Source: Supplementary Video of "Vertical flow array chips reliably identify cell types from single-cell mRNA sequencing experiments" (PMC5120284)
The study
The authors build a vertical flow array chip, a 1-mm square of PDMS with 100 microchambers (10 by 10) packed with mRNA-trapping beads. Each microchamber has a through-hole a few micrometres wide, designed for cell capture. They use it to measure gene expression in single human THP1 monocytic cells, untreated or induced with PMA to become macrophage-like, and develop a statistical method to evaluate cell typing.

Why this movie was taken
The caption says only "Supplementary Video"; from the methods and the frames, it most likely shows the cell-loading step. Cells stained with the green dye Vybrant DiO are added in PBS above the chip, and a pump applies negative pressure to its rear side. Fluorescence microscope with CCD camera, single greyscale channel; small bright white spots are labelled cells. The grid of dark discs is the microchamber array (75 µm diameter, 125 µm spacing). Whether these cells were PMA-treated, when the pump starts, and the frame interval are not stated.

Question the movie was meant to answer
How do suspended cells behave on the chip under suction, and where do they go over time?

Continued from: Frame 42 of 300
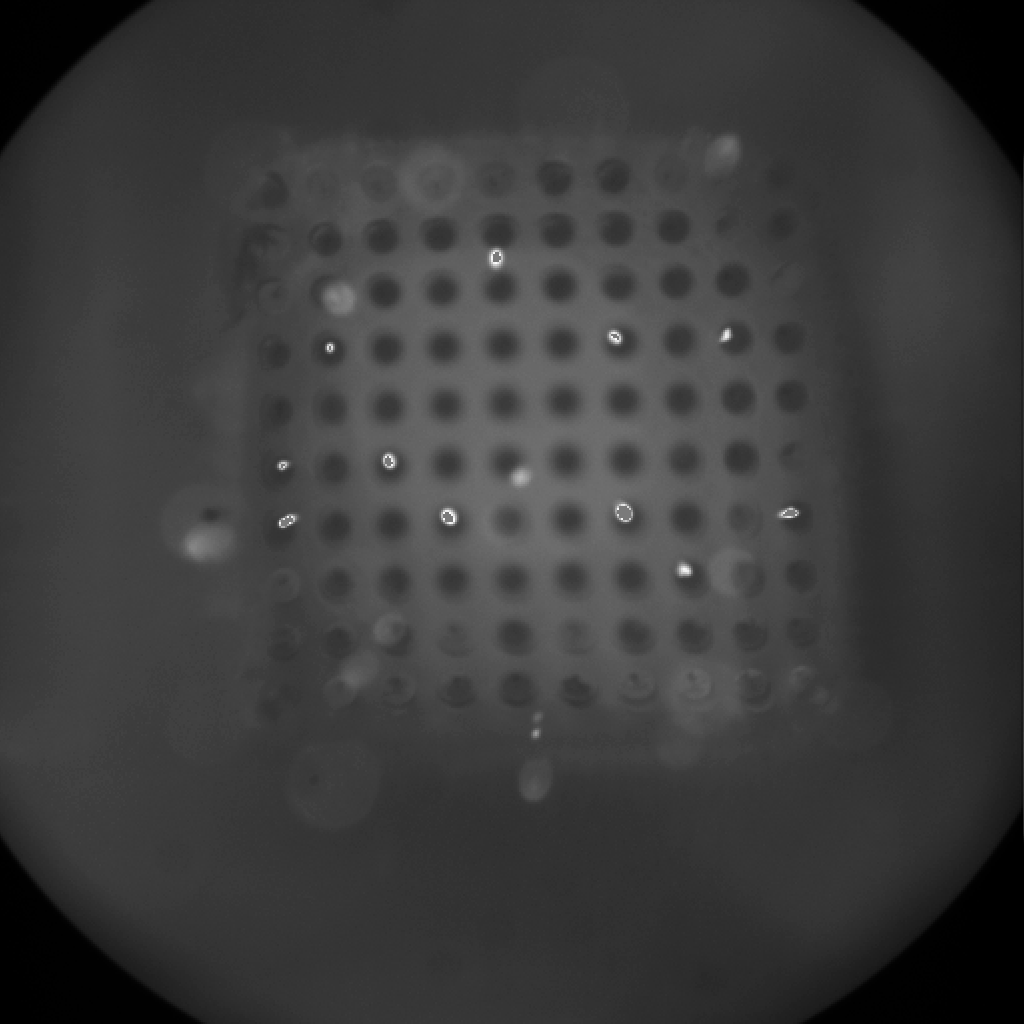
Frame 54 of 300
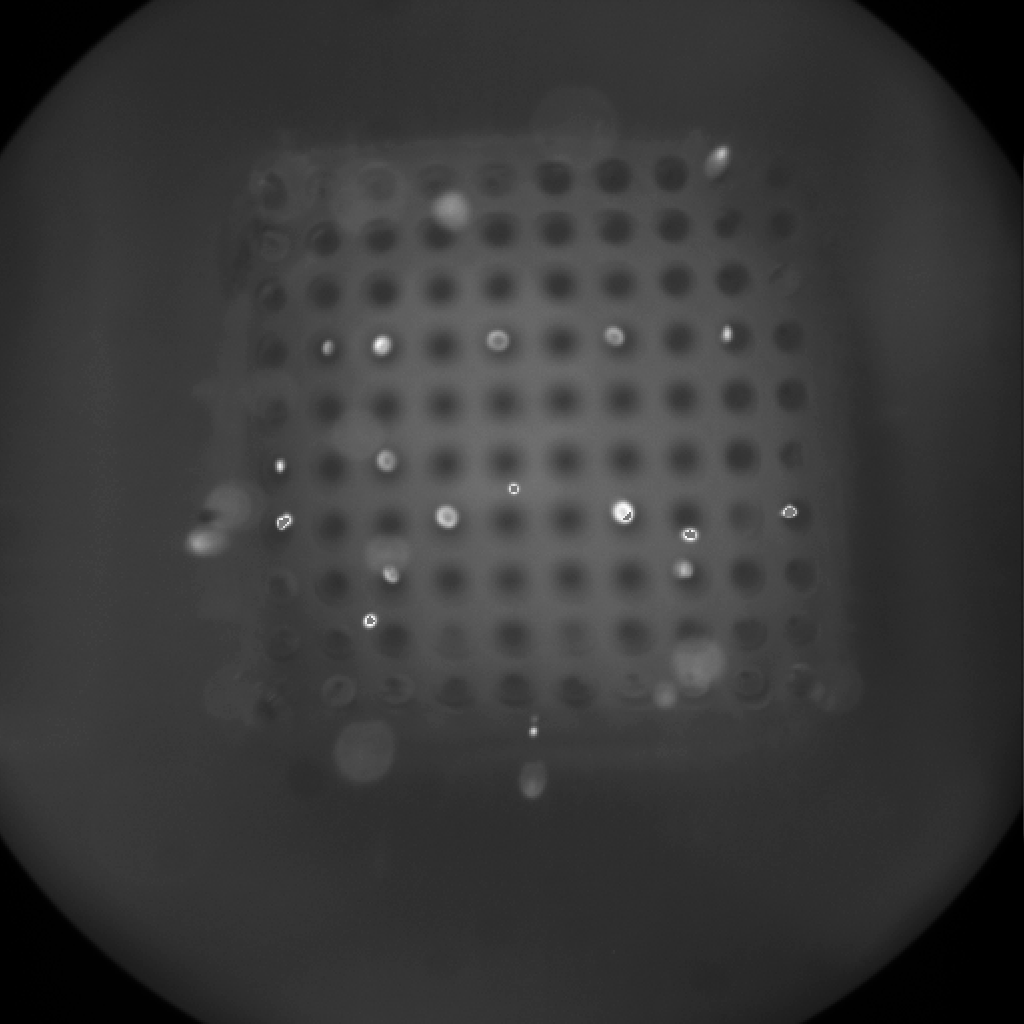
Suction is drawing THP1 cells inward from several sides, probably as flow into many holes adds up to a stream toward the array's middle. Upper cells travel down the array, lower cells up, and the right-hand cell inward. Three new cells have stopped in dark chambers, two in the fourth row and one in the eighth. The upper-left arrival settled beside an occupied chamber, as expected if a trapped cell diverts flow.

An open chamber does not guarantee capture: one cell crossed a dark third-row chamber, then streaked into the one below, so its path may have been too high or fast. Another sharpened at a central sixth-row chamber and vanished, perhaps through the hole; the small sharp body now just below it is a separate, later arrival.

Several held cells in the interior have become softer, ring-like spots, while transit and edge cells stay sharp. They are probably out of focus, drawn deeper or lowered by the PDMS bowing under suction, rather than losing dye.

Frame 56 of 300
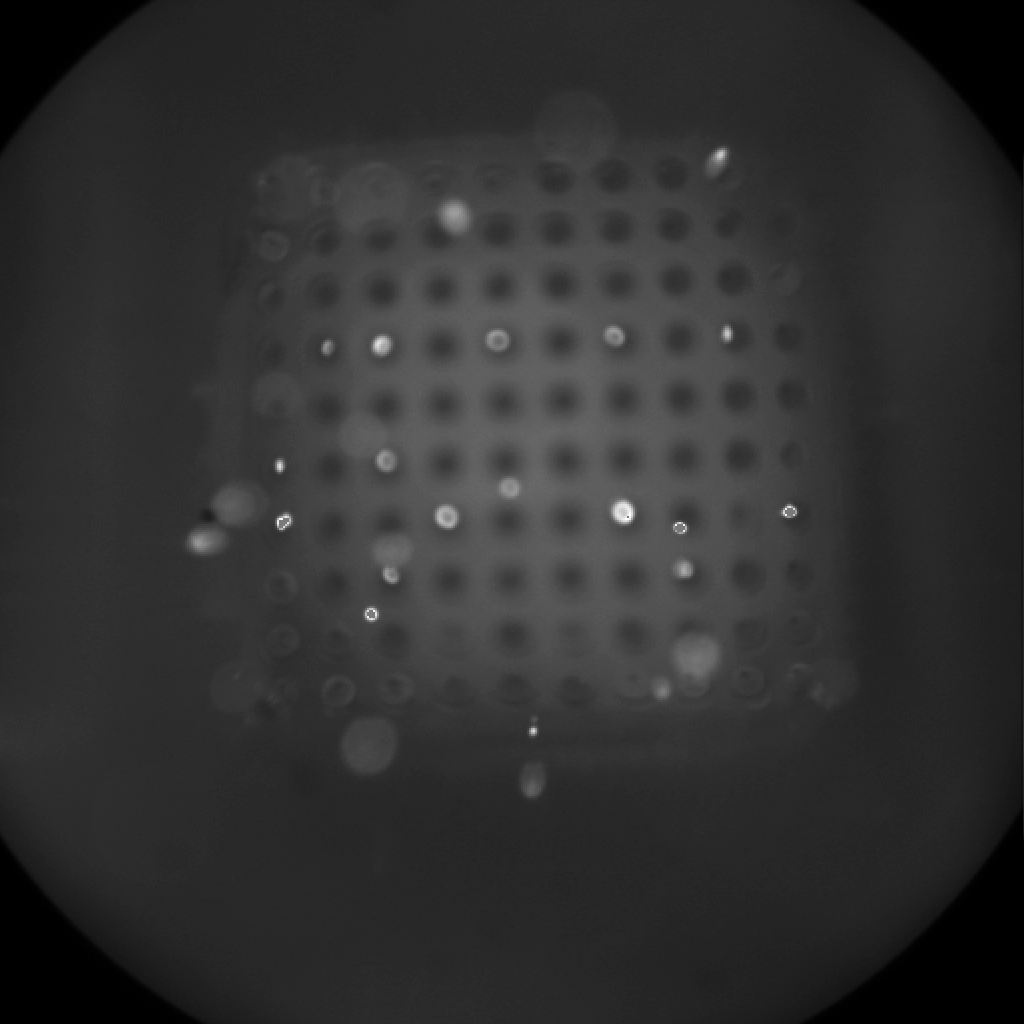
Suction keeps drawing THP1 cells inward from several sides, but no new cell is clearly captured over this short interval. Blurred upper cells drift down the array and lower ones up. A sharp cell moves steadily, roughly 20 µm, toward a dark seventh-row chamber, while another at the lower left creeps upward between chambers. The cells already held in chambers keep their places.

The small central cell turns from sharp to a soft, ring-like disc while still between chambers. It has probably sunk below the focal plane before reaching a hole. That weakens the idea that the other interior cells softened by being pulled into holes, and favours a central surface below focus, perhaps bowed by suction.

Outside the left edge, a broad, blurred cell drifts toward the array while its neighbour stays put. Fluid therefore does move there, at least higher up, so my earlier explanation needs correcting: the stationary neighbour may be stuck, or lie in slow flow near the surface.

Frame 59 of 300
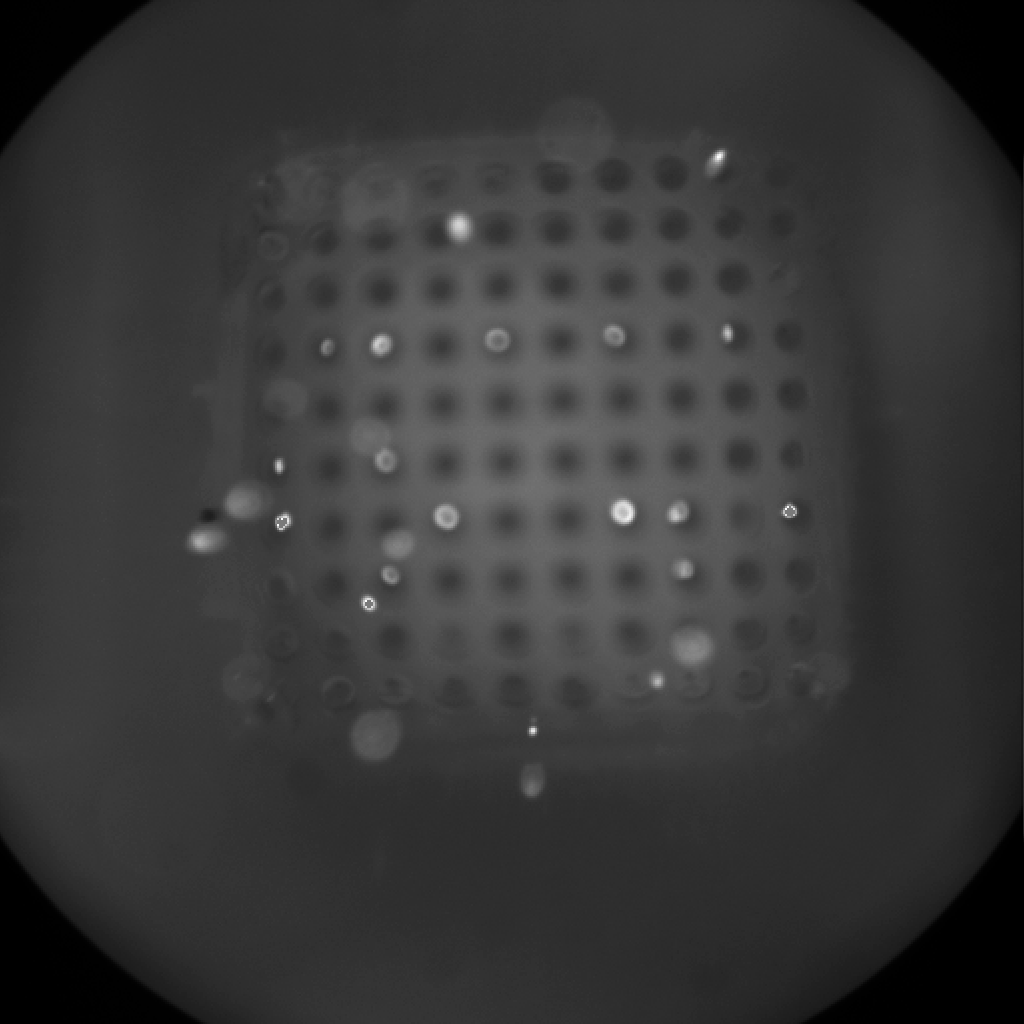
Suction delivers one cell to a chamber and apparently loses another. The sharp cell approaching the seventh-row chamber on the right travelled about 30 µm into it, reaching the off-centre point where others stop, and turned broader and two-lobed as it arrived. It is probably lodging at the hole, though it has not yet been seen to hold still, and it may be a doublet.

The small central cell shifted slightly toward the chamber below, grew fainter and broader, then disappeared within about two frames. The bowed-surface explanation I favoured does not account for this, because held cells nearby remained visible. It was probably drawn downward out of view, but it vanished near the rim rather than over the usual stopping point, so passage through the hole is unproven and rupture remains possible.

Cells still in the PBS keep converging and descending: the upper one sharpened, and several broad discs shrank as they moved inward. Some edge chambers look darker, but the whole field, including the area beyond the array, is recovering from a brief dimming, so this is not good evidence of spreading inflow.

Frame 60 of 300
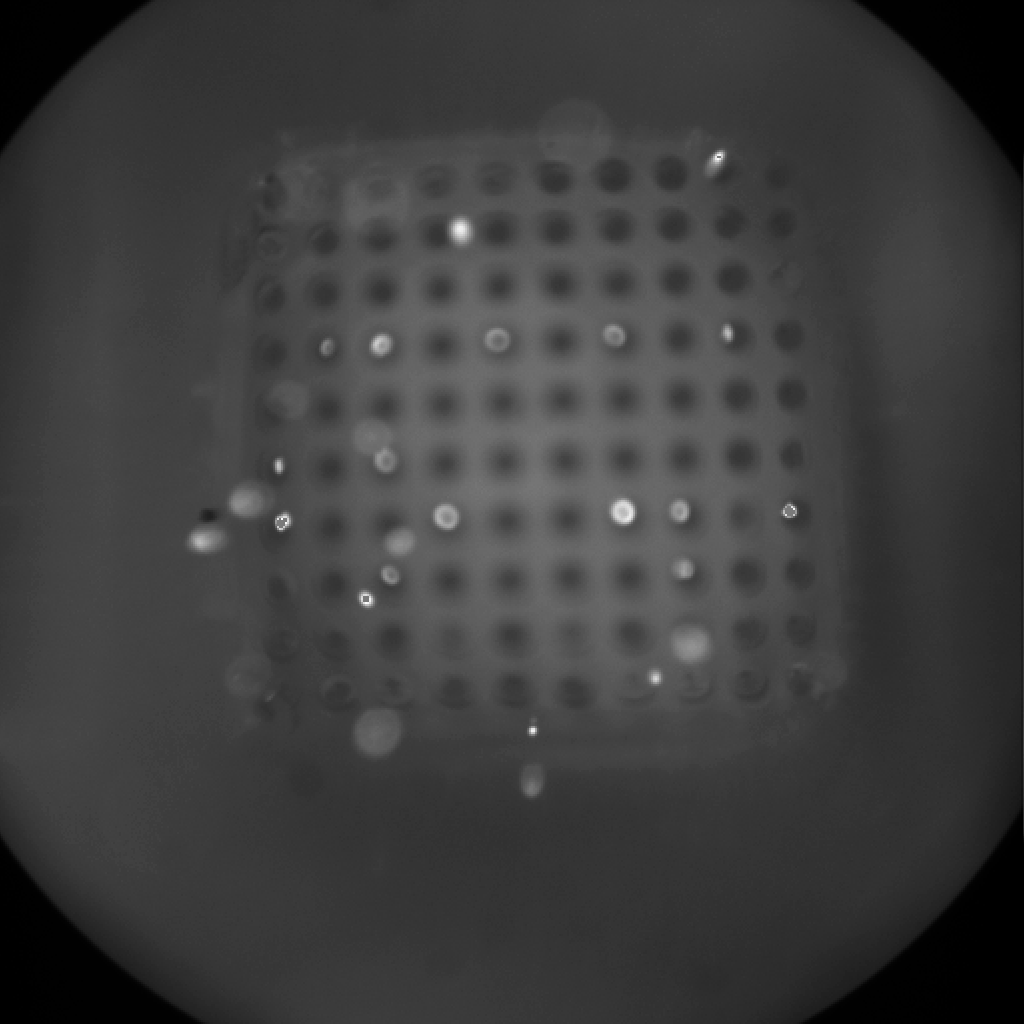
Suction has probably seated the THP1 cell that entered the right-hand seventh-row chamber. It moved only a few micrometres further, after about 30 µm in the approach, and its two-lobed outline became a single compact ring like those of other held cells. That makes the doublet I suggested less likely: the lobes were probably motion blur or a change of focus as the cell settled, though one frame cannot prove it is held.

Flow still carries other cells inward by roughly 5–15 µm. The upper cell sharpened slightly as it moved down the array, while lower cells moved up. The sharp lower-left cell is moving up beside an occupied chamber but veering into the gap between it and an open one, rather than toward the held cell. Diverted flow could do this, but the general upward stream could too.

Several left-edge chambers look darker, but the whole field is still brightening after its brief dimming, so only lasting darkening would show inflow extending outward. Two bodies just below the array stay fixed, probably stuck.

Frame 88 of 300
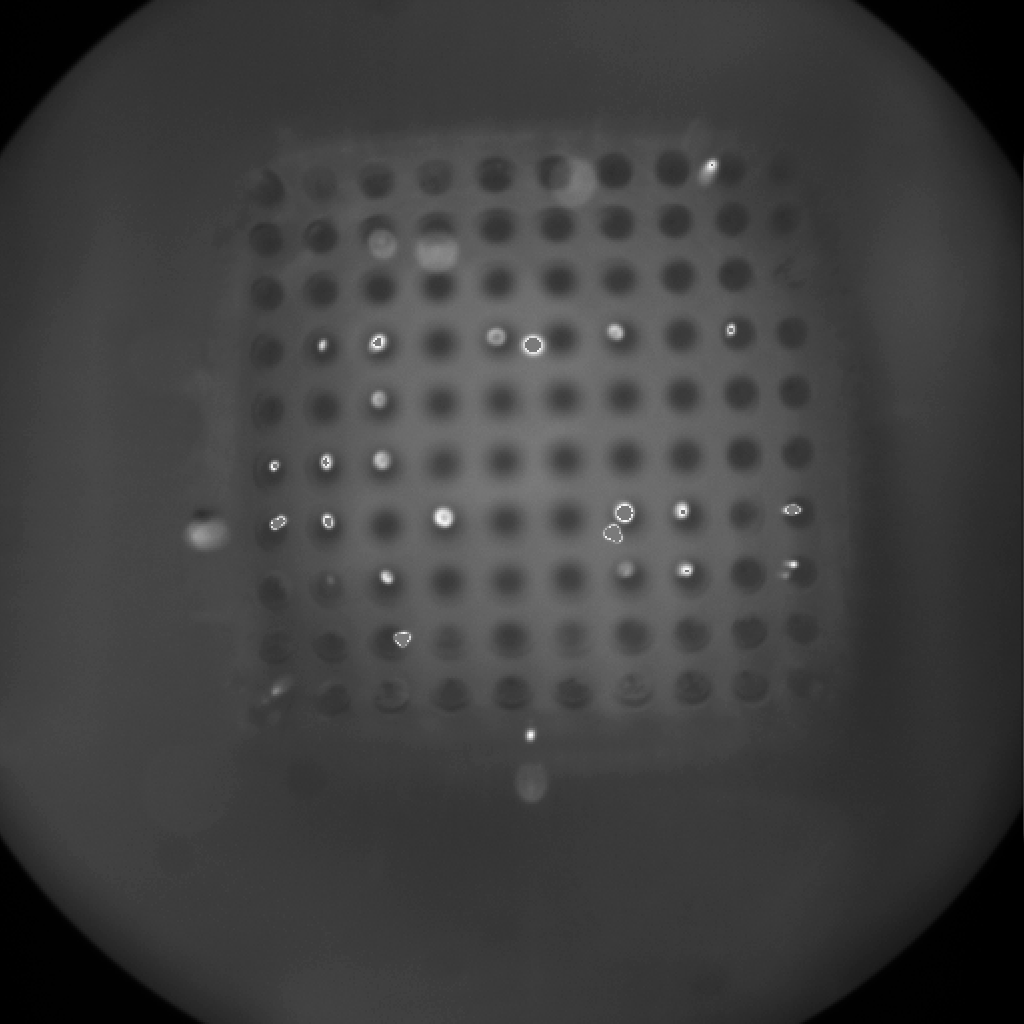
Occupied holes seem to steer incoming THP1 cells toward open ones. The upper cell descended to an occupied fourth-row chamber, skirted the held cell and is heading for the open chamber next door, as expected if a lodged cell plugs its hole; in modelled single-cell traps, a lodged cell likewise cuts flow through its trap and diverts it (PMC4661846). Similarly, the large lower-right cell passed a just-occupied eighth-row chamber and crept to the rim of another occupied chamber above.

The broad body entering from the left resolved into two cells that settled in vertically adjacent chambers. Another cell streaked into the fifth row and stopped, and one has just reached the right edge.

Lodging can still fail: the sharp lower-left cell entered an eighth-row chamber, then faded nearly to nothing; another stopped briefly in the seventh row and vanished; a third entered a sixth-row chamber, spread into a pale patch within two frames and was gone. That sixth-row chamber also failed to hold a cell earlier, so its hole may be wide. Passage through the hole is likely, though rupture is possible.

Interior cells sharpened abruptly as an edge cell blurred, so their earlier softening was a focus mismatch, not proof of being drawn deeper.

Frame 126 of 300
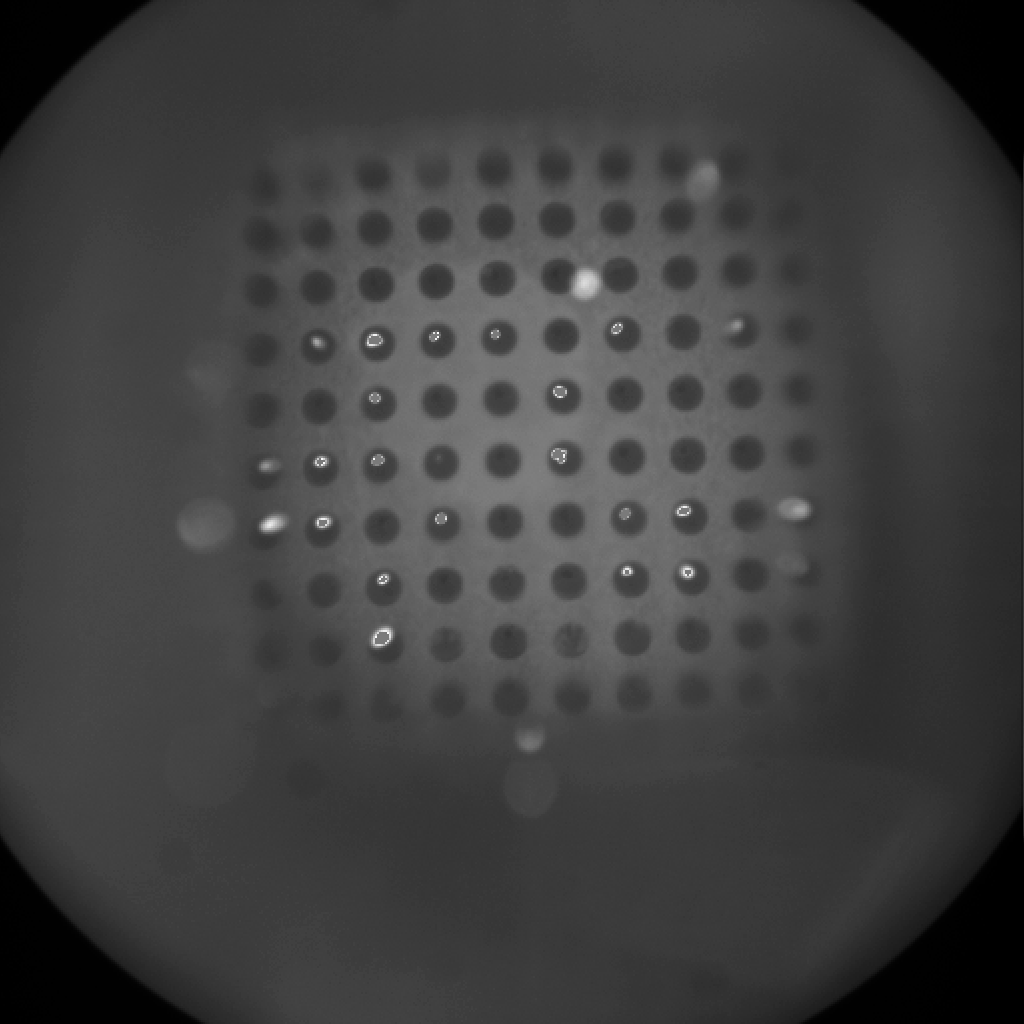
Suction has seated four more THP1 cells, each alone in a chamber that held no visible cell, so the array is filling largely one cell per hole. The strongest case for diversion is the large lower-right cell, which left its occupied seventh-row chamber, travelled up and inward to an open sixth-row one, and has stayed there. The lower-left cell lodged in the ninth row. Of the paired descending cells, one entered an open fourth-row chamber; the other passed an occupied neighbour, skirted a second chamber and has just stopped in the row below. A third is still descending.

The previous note's fourth-row cell entered the open chamber next door but was not held: it faded to a pale patch within two frames, and a diffuse glow soon appeared just beside that chamber. It probably slipped through, the glow being the cell or its dye below focus, though rupture is possible. Cells already lodged all kept their places.

With central chambers now sharp, a small dark spot, probably the hole, shows off-centre in empty ones, on the same side and at a similar distance (about 15–20 µm) as the lodged cells. A bright speck sits at that spot in the sixth-row chamber that lost a cell, probably dyed membrane left behind. Arriving cells look smaller and dimmer once seated, perhaps partly squeezed into the hole, though glare or depth could explain this. Focus, not dye loss, softened the edge cells.

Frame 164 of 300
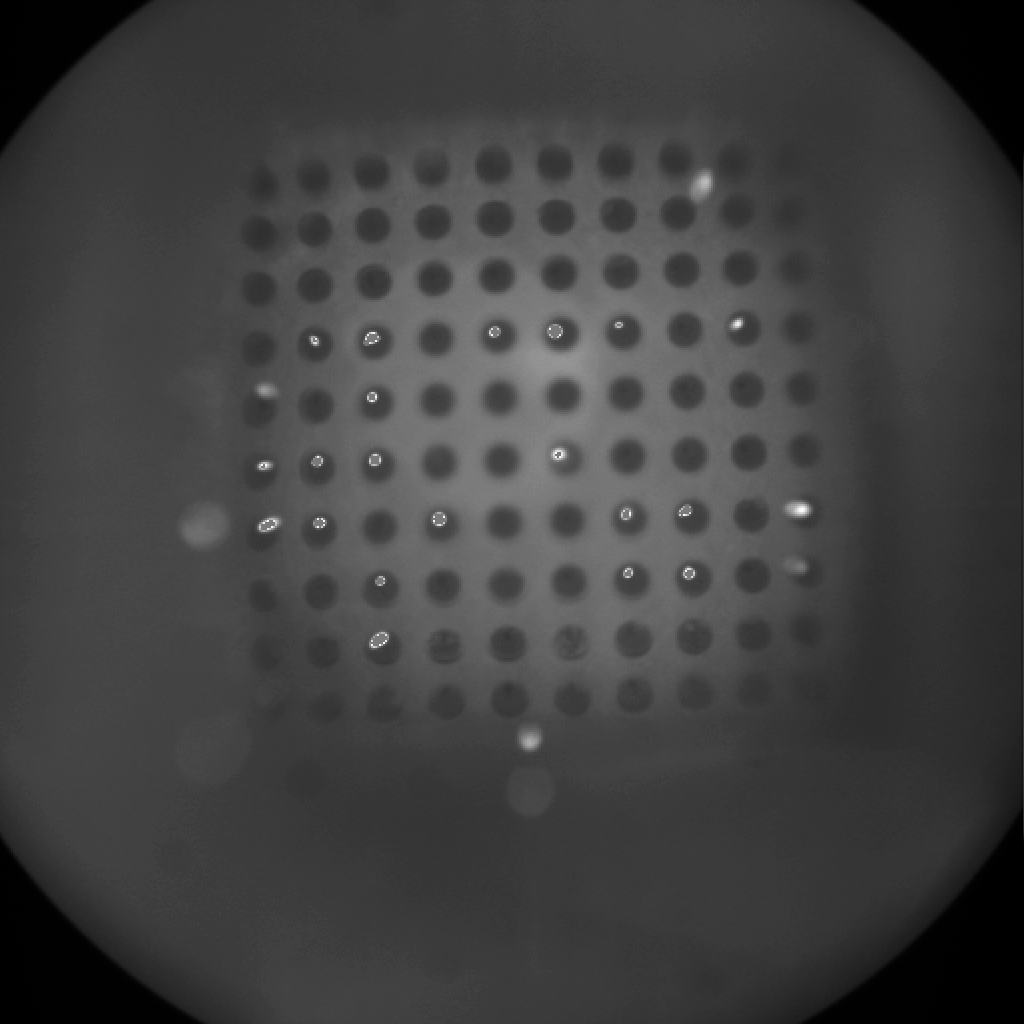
Capture is proving reversible: suction seats one THP1 cell here but apparently loses two held ones. The descending cell crept about 100 µm into an open fourth-row chamber and stopped near the usual point, much more slowly than the earlier streaking captures. It may have been rolling along the PDMS, or local inflow may be weaker.

In the same row, a held cell shrank to a tiny point in one frame and was gone in the next, while its neighbours stayed unchanged. The fifth-row cell below the new arrival compacted and blurred at its hole over about three frames, then disappeared, as a diffuse glow appeared nearby. Squeezing through the hole would fit both, with the glow coming from a cell below focus. Rupture that spread dyed membrane could look similar. The sixth-row cell has compacted likewise but remains, so it may be next.

Another cell is entering focus at the fifth-row left edge, and the last pale upper chambers have darkened, consistent with wider inflow. The array spread about 1% as edge cells sharpened, so chip bowing or refocusing explains that sharpening.

